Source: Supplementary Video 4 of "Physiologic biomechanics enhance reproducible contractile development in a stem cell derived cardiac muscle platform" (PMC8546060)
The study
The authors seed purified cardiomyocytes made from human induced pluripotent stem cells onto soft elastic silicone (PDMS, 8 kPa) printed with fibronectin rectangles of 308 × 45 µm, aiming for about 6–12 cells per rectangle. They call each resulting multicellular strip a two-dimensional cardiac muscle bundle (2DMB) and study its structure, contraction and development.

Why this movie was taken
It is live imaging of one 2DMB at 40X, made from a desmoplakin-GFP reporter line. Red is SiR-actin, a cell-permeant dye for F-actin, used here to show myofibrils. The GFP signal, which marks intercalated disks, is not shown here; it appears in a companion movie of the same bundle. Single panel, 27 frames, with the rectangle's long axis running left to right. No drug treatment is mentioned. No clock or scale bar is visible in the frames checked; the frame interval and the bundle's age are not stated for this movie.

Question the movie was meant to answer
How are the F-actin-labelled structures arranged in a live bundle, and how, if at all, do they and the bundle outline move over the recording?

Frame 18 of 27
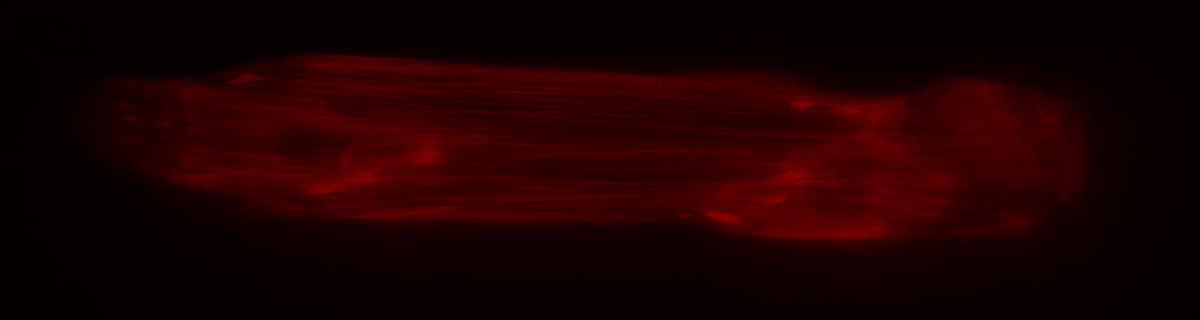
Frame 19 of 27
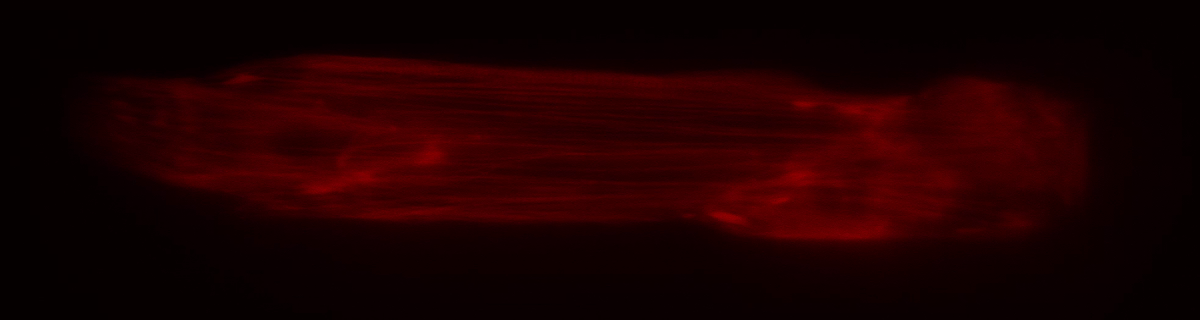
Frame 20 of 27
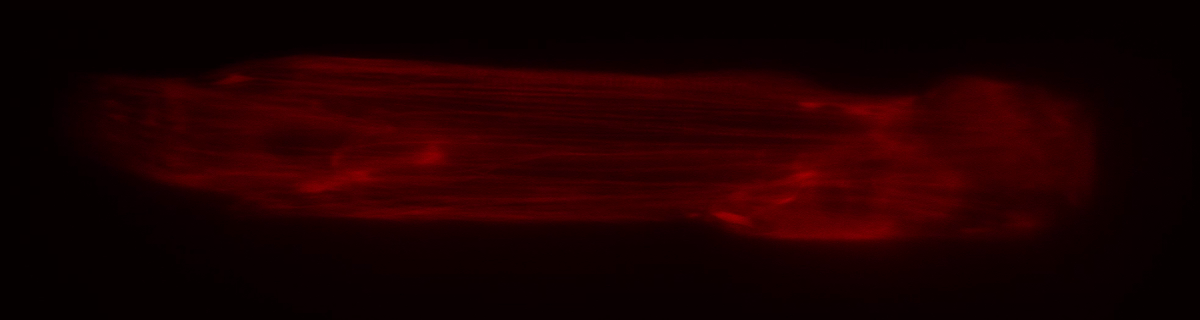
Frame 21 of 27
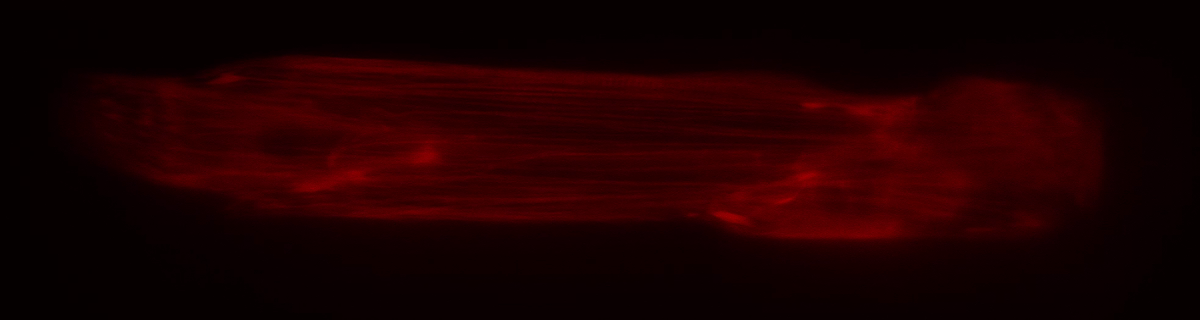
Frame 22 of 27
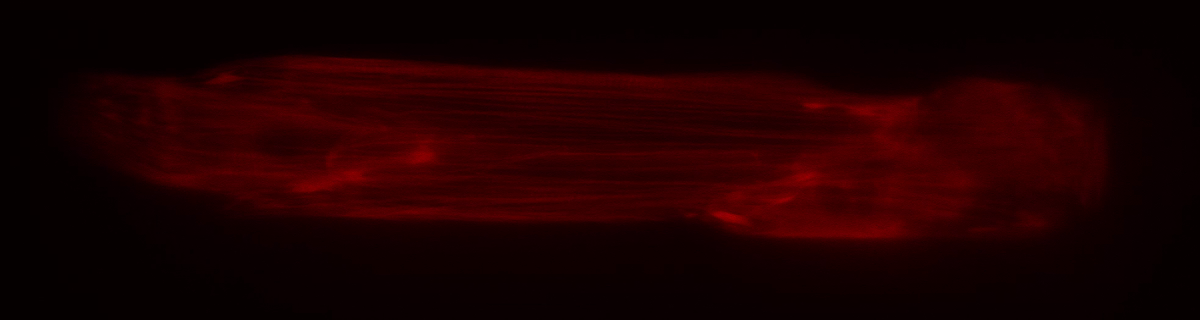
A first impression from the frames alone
Relaxation passes along the strip: the faint-side cells keep shortening while the nucleus end already lengthens, and the middle is dragged past rest before returning. Seen: around frames 18-20 actin at the nucleus end moves outward while the junction-like streaks and central fibrils travel toward the faint end. They turn back around frame 21, when the faint-side tip recoils strongly. Frames 2-6 show the same swing, so it repeats over the two recorded beats. Established: in whole hearts, a segment that shortens after its neighbours have begun to relax is described as post-systolic shortening, and coupled segments in series exchange length when their relaxation differs. Inference: this strip of a few cells may be a minimal version of that behaviour, arising from cell-to-cell differences in calcium decay, cross-bridge detachment or load. Actin alone cannot choose between these.

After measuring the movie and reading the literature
Muscle strip's middle overshoots while one side relaxes
In a tiny strip of beating human heart cells, one part lets go a few video frames before the rest, and the middle of the strip slides past its resting place toward the still-shortened part before everything returns.

The cause of this swing cannot be tested here: there is no calcium, force, pacing or stated frame interval. What follows is about motion.

The strip in Video 4 does not relax as one unit. Tracked actin landmarks show both ends pulling in by 20-25 pixels. At frames 18-20 the left end runs back outward while the right is still held in. The middle moves right, passes rest by about 3 pixels and returns by frames 21-22. Frames 3-6 repeat it: 2 of 2 beats, with resting wander of 0.04-0.2 pixel.

Strain between landmarks is immune to a shift of the whole image. The left segment loses its shortening between frames 18 and 19, while the right goes from -6.7 to -7.4 percent at frames 18-20. One patch stretches about 3 percent beyond rest in both beats. So the observation holds, but 'passes along the strip' is too tidy: only the upper band relaxes in left-to-right order.

The swing appears in 6 of 12 bundles: this one, also in desmoplakin over two beats, the Video 3 bundle and 4 of 10 boxed bundles in Video 2, on every recorded beat there and in either direction. The other six show little or none, and my cut-off was set after seeing the data. Resting neighbours stay still, excluding the stage in Video 2. Stretch past rest is weaker: 4 of 12 bundles, 0.4-0.9 percent outside Video 4, absent in one overshooting bundle, and no larger than tracking error in Video 3.

The best account is series coupling of segments with unequal time courses. In Video 3, too, neighbouring segments peak six frames apart. Timing differs more on relaxation than on shortening, which disfavours conduction delay, but late-relaxing segments also rise late. Calcium, cross-bridge, load and adhesion causes remain open, and 'post-systolic shortening' is only an analogy.

The source paper does not report this in the text searched or in Figs 1, 2, 8 and Supplemental Figs 2, 3, 11; it assumes symmetry and merges inner-half tracking. Its Video 6 caption describes neighbour-driven stretch only in nonpatterned cells. The nearest paper opened shows regional heterogeneity on this same platform. Unsynchronised subdomains, sarcomere tug-of-war and in-series muscle interaction are also in print. What is left as new is narrow: the midpoint overshoot and its repeated direction. The finding is real, common but not universal, and a new case of known mechanics.

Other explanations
1. Stage or focus shift (0.03): strain between landmarks changes; the swing is locked to the beat; in Video 2 resting neighbours hold within about 0.03 px while one bundle moves 1.0 px. No fixed marks were tracked in Video 4 itself.
2. Electrical delay or a travelling wave as main cause (0.08): a roughly 1-frame rise difference exists, but the relaxation gap is 2-3 times larger and the order is not monotonic. The needed test, pacing from each end with fast imaging, cannot be run here.
3. Passive rebound of silicone or uneven adhesion alone (0.1): could set the size. Right segments are at or near peak shortening during the overshoot, which rebound alone does not predict; traction was not measured.
4. Static strong and weak cells with one shared time course (0.05): moves the middle but does not reverse it during relaxation.
5. Tracking error (0.03 for Video 4; higher for Video 3): two channels agree; Video 3 carries up to 2 px closure error at x690-770, under 0.7 px at x610-650.

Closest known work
Nearest: PMC12784218 (opened): same 2DMB platform, shared authors; sarcomere length by left, centre and right thirds, 'spatial heterogeneity in contractile behavior' (Fig. 1B-ii) and mention of 'asynchronous activation'. Left as new: the midpoint passing rest during relaxation, with a direction that repeats per bundle. Its Fig. 1 and 130 public movies were not inspected and may contain the effect.
PMC10965069 (passages): cardiac microbundle subdomains peak at different frames; different constructs, no overshoot in passages read.
PMC13574337 (passages): sarcomere tug-of-war and overextension beyond rest, often at the end of contraction, in micropatterned hiPSC cardiomyocytes; single sarcomeres, largely stochastic.
PMC4821177 (passages): in-series muscle duplexes with unequal timing; larger preparations.
Others seen only as abstracts.

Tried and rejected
Fixed-template tracking of Video 3 failed (correlation down to 0.18, jumps to the search limit); replaced by frame-to-frame tracking (0.64 or more). Windows that jump in Video 4 (top band x590-630, bottom band x70-110) were ignored. A single relaxation wave was rejected. Stretch past rest as a general feature was rejected: 4 of 12 bundles, not above error in Video 3. The first count '4 of 10' stands, but in r5c3 and r10c1 part of the effect is a middle near zero at peak that swings out, rather than a sign reversal (r5c3 also has a window reversing from +1.1 to about -0.7 px). Quarter-segment half-fall times in Video 2 were too noisy to use.

